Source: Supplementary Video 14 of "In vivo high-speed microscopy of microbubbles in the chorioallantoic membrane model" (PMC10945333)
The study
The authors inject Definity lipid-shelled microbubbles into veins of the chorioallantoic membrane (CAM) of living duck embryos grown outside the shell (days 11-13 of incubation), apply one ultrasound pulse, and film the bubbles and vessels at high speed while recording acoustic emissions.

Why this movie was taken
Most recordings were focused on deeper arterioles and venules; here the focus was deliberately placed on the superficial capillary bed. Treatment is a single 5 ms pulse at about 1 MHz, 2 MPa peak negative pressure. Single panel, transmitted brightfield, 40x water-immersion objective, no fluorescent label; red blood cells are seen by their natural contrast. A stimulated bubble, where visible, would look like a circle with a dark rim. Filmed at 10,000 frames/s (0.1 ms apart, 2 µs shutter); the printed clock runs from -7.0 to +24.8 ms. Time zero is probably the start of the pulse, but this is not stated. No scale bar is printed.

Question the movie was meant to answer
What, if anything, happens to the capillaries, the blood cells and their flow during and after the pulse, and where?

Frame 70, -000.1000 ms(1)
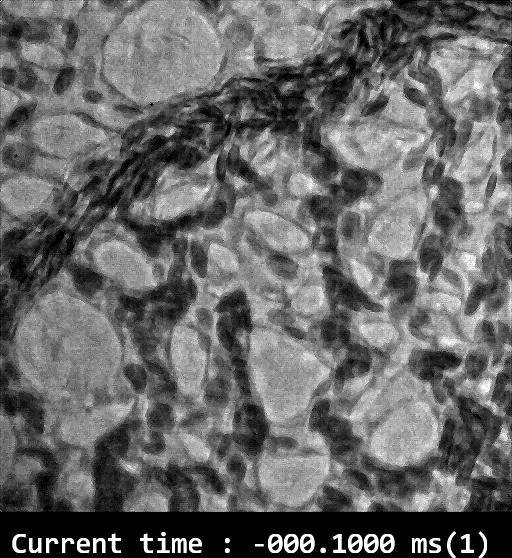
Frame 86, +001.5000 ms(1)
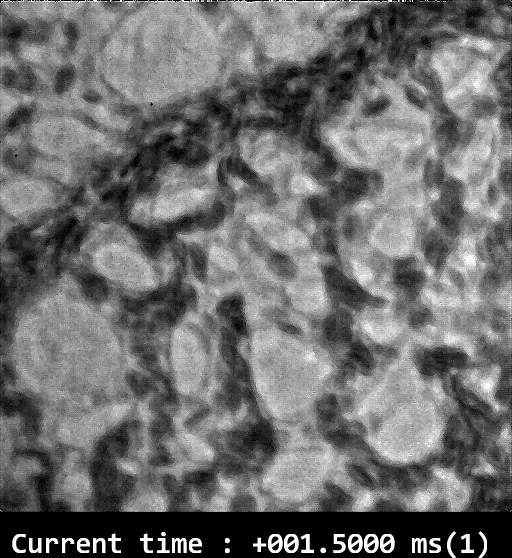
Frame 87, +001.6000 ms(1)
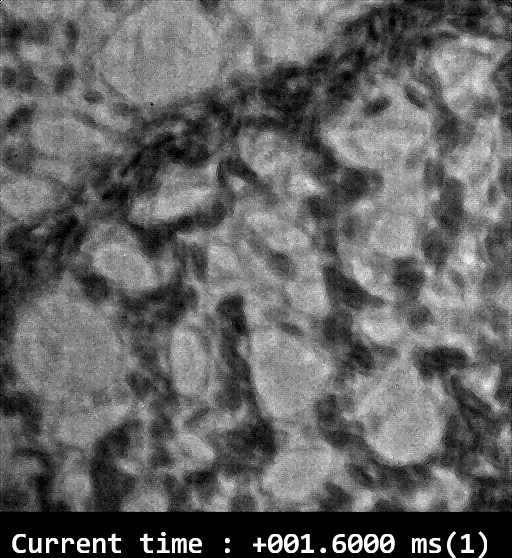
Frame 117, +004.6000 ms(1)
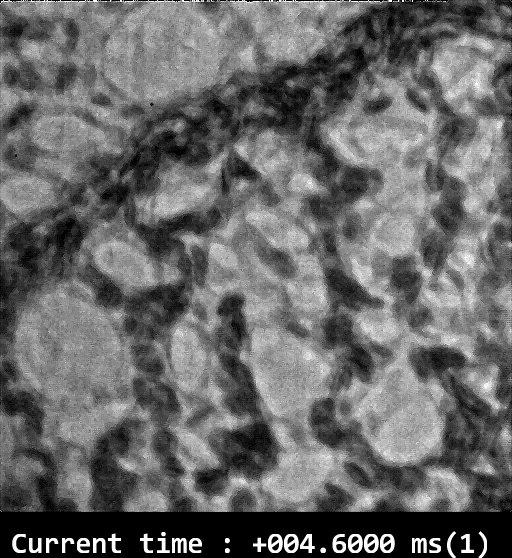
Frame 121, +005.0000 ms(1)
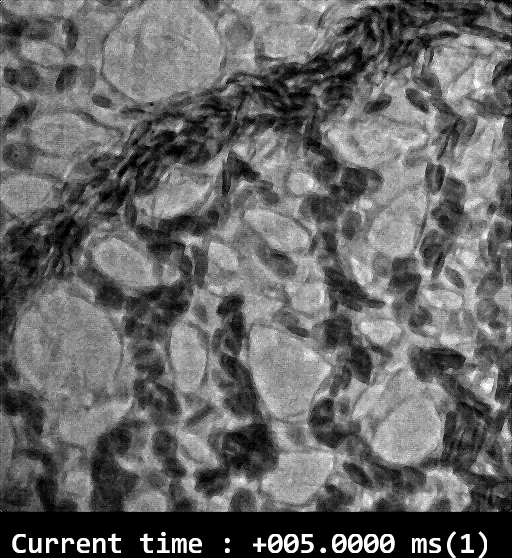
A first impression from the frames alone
Capillaries reverse about 2 ms before the venule they appear to join. By about +1.5 ms red cells in the left-hand columns already move away from the wider vessel, while blood in that vessel still runs forward after its surge. It halts only near +3 ms and then runs backward. The two therefore do not switch as one rigid circuit. Inference: low pressure may spread outward from the bubble site through compliant, cell-packed channels, or stored volume in the distended venule may drain first. At this scale fluid inertia should be negligible, so a millisecond lag would point to vessel compliance or to a decaying acoustic push on the venule. The blur during the pulse makes the exact lag uncertain.

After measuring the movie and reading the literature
Venule reverses late, held forward during the pulse
After a bubble broke out of a capillary, blood in six of eight measured capillary stretches turned back within about half a millisecond, while the one wider vessel surged forward, turned only after 2.6-4.5 ms, and ran backward faster as soon as the 5 ms ultrasound pulse ended.

The test that would name the cause, a pulse without bubbles, does not exist among the movies opened, and everything below is one venule in one embryo.

When a bubble breaks out of a capillary here, the capillaries and the wider vessel they appear to join do not turn around together. Six of eight capillary stretches run toward the break within 0.4-0.6 ms, although three of those times are insecure until just over 1 ms because of blur and the passing bubble. The wider vessel surges forward, decays with a time constant near 1 ms, and reverses at 2.6-4.5 ms in its five segments. The first reader's observation is right, with two exceptions among the capillaries: one link turns at 1.8 ms, and the stretch next to the venule is first pushed into it and then hardly moves.

The end of the pulse adds a clue. When the 5 ms exposure stops, all five venule segments step backward by 1.2-2.0 px/ms within about 0.3 ms. Four of eight capillary stretches do not change and four speed up toward the break, by up to 0.77 px/ms. So something pushed the venule forward while the ultrasound was on, and its release may also feed the break.

I tested whether blur fakes this. Matching the blur changes venule speed by at most 0.12 px/ms, no other time gives a comparable step, and the distance travelled between sharp frames before and after the pulse agrees with the blurred tracking to within 0.9 px. One test went the other way: subtracting the average image erases the step in two of five segments. On simulated sequences of known motion that method invents backward speed, so I discount it, without excluding a static ghost entirely.

Subtracting the step brings reversal to about 2 ms, so it explains roughly 1 ms of the lag if the push was constant, which is untested; the decaying surge explains the rest. A compliant venule emptying slowly would not switch at 5.0 ms, though compliance may shape the decay.

The source is inferred. S3, with a bubble at the frame edge, also steps, but relaxes within 1-2 ms, unlike here; S1 and S2 show no clear step, and S4 and S5 are unresolved. An unseen bubble is favoured at about 45%; a direct acoustic push is possible, but the beam runs along the viewing axis.

The paper reports immediate flow changes, reversals in connected vessels and the early reversal of two capillaries in this movie. I found neither the venule's delay nor the pulse-end step there or in the passages read of three other papers.

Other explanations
A. Direct acoustic push on venule blood: for, switches off with the pulse and is largest in the widest vessel. Against, the beam is coaxial with the objective, so mainly along the viewing axis; no step in S1 (94 um vessel, but 1 MPa). About 25%.
B. Compliance or stored volume: for, threshold width in segment b fell from 40.5 to 36 px, tau is about 1 ms. Against, widths are erratic in a and c and confounded by blur; segments surge almost in step; an abrupt change at 5.0 ms is not predicted. May shape the decay; about 15% as the main cause.
C. Pressure spreading outward: for, segment a reverses last. Against, the right-hand venule segments turn first and the capillary next to the venule hardly turns. About 5%.
D. Blur or refocus artefact: unlikely after a check blur matching and a check path closure, but a static ghost in the blurred frames is not fully excluded, given the failed subtraction test. About 5%.
E. Fluid inertia: negligible at this scale (established physics).

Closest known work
Nearest: PMC10945333 (source, opened): same movie and early capillary reversal, and reversals in connected vessels. Left as new: the venule's delay and the pulse-end step, in one vessel. PMC9800738 (opened, passages): reversals in disrupted and in up- and downstream tumour vessels; no millisecond timing. PMC11798480 (opened, passages): high-speed films of bubbles in brain slices with 10 ms pulses, microstreaming; no blood flow. PMC7605868 (opened, passages): gel indented by a bubble relaxes at pulse end over 1-2 ms, no motion without bubbles; gel, not blood flow. PMC12486155: title and opening only.

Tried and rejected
Threshold vessel width: jumped between 21 and 48 px in segment c without physical change. Reversal time against path length: no simple ordering. Pulse-mean subtraction: removed the step in d and e, failed calibration. Quadratic-extrapolation step test: false steps of several px/ms at 4 ms in S3 and S4, so S4 and S5 stay unresolved; S3 is accepted from its frame-by-frame trace, with a brief tissue shift of about 2 px/ms there. My earlier wording that the step is nearly absent from most capillaries was too strong: 4 of 8 change.

